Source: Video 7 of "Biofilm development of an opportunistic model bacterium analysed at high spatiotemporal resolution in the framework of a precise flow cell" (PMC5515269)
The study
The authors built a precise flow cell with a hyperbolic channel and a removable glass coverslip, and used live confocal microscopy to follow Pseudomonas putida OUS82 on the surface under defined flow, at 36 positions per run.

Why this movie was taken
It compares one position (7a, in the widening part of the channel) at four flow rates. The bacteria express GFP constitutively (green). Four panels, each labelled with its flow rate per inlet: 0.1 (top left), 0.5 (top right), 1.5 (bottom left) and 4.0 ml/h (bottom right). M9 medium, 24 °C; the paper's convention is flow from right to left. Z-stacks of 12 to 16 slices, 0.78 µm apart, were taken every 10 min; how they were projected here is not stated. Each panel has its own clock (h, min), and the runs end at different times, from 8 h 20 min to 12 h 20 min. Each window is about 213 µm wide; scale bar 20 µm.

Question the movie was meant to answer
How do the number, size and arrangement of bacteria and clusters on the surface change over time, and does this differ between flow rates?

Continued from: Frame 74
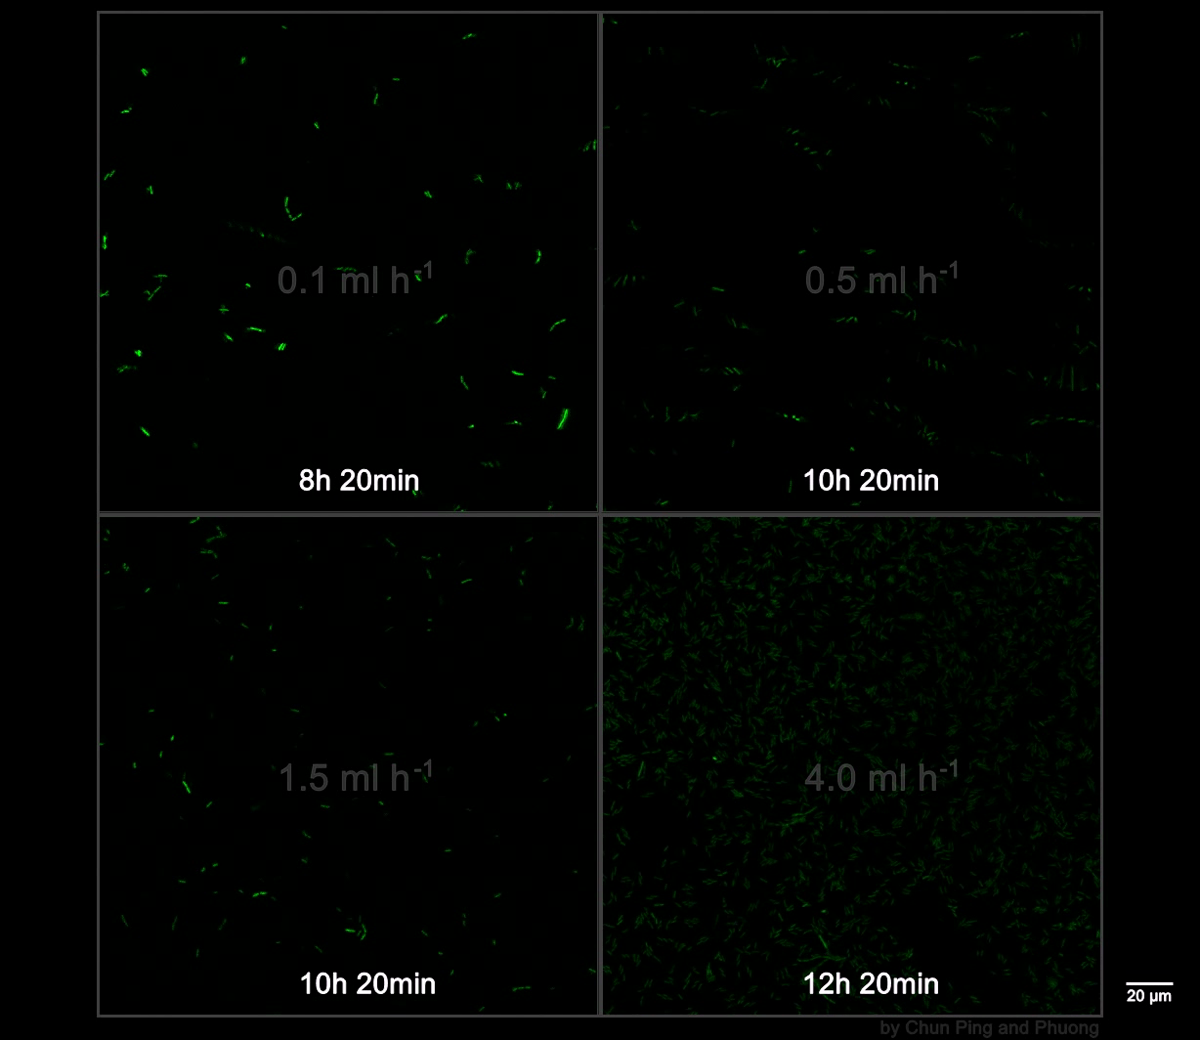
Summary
*P. putida* settles as single rods and divides in place, so founders become clonal rafts; it later gives them up by releasing individual cells. At 10 min each field held about a dozen to 50 cells. By 2 h the rods had lengthened, and by 3 h 40 most founders were clones of two to eight. Until about 6 h clones doubled in roughly an hour at every flow rate, mainly by widening into flat rafts at constant packing, and fused with neighbours. Only 0.1 ml/h kept gaining many founders after 2 h.

Release then followed flow order. Cover peaked near 6 h 20 at 0.1 ml/h, 7 h at 0.5, 7 h 50 at 1.5 and 9 h 10 at 4.0, and release became general near 6 h 40, 7 h 40, 8 h 20 and 9 h 30. Rods left from within clones, with remnants on the old footprints, which argues against shear tearing clusters away. In other work, nutrient starvation lowers cyclic-di-GMP and LapG cuts LapA (PMC5741744); depletion of carbon or oxygen probably acts here. Slower flows ended with scattered or drifting cells, whereas 4.0 ml/h kept a carpet of mostly separate rods to 12 h 50.

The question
Largely answered for this position. Cell number, cluster size and crowding rise at all four rates, largely through division, then clusters collapse. Early differences (0 h 10, 5 h 50) mostly reflect founder number and spacing, with no clear effect of flow on growth rate. Flow shows in when growth ends and how much has built up: peak cover is about 12, 18, 19 and 29% of the glass from slowest to fastest. In the paper's own volume plot (Supplementary Video 6) this position peaks near 27, 43, 60 and 110 thousand µm³, so late clusters at fast flow also thicken. At 7 h 20, 0.1 ml/h is nearly empty, 0.5 is loosening, and 1.5 and 4.0 are compact. By 9 h 10 only 4.0 keeps large clusters, and they are opening. One field per rate cannot exclude run effects; counts are approximate, dimming hides some cells, and the runs end at different times.

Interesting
First, singles covered bare glass before resident clones opened, clearly at 0.1, 0.5 and 4.0 ml/h; at 1.5 the two nearly coincided. The order is clear, the source is not. In Supplementary Video 6 the loss of biofilm at 0.1 ml/h sweeps across positions, from 12 at about 6 h to 1 at about 7 h 30; 1.5 shows the same trend more weakly. If numbering follows the flow, downstream sites empty first, which fits depletion along the channel, and the early singles here would have to be shed by upstream biofilm that was still growing, or swim in. Test: place differently labelled strains upstream.

Second, at 4.0 ml/h clusters dissolved while about a thousand rods or small groups stayed on the glass, most holding their places for tens of minutes. Holding clone-mates and holding glass may fail separately, though resettling could have built part of the layer. Moderately sure. Test: track single cells every few seconds, with LapA labelling and LapG or matrix mutants.

Third, 40-fold faster flow delayed general release by only about 2 h 50, just under three doublings. Exponentially growing demand may quickly overtake extra supply. Larger clusters lost more at the onset at 0.1 and 1.5 ml/h, which fits local depletion, though the size effect faded within 10 to 20 min. The delay is clear; its cause is a guess, as founder number differs. Test: match inocula, vary carbon and oxygen separately, and use oxygen and cyclic-di-GMP reporters.

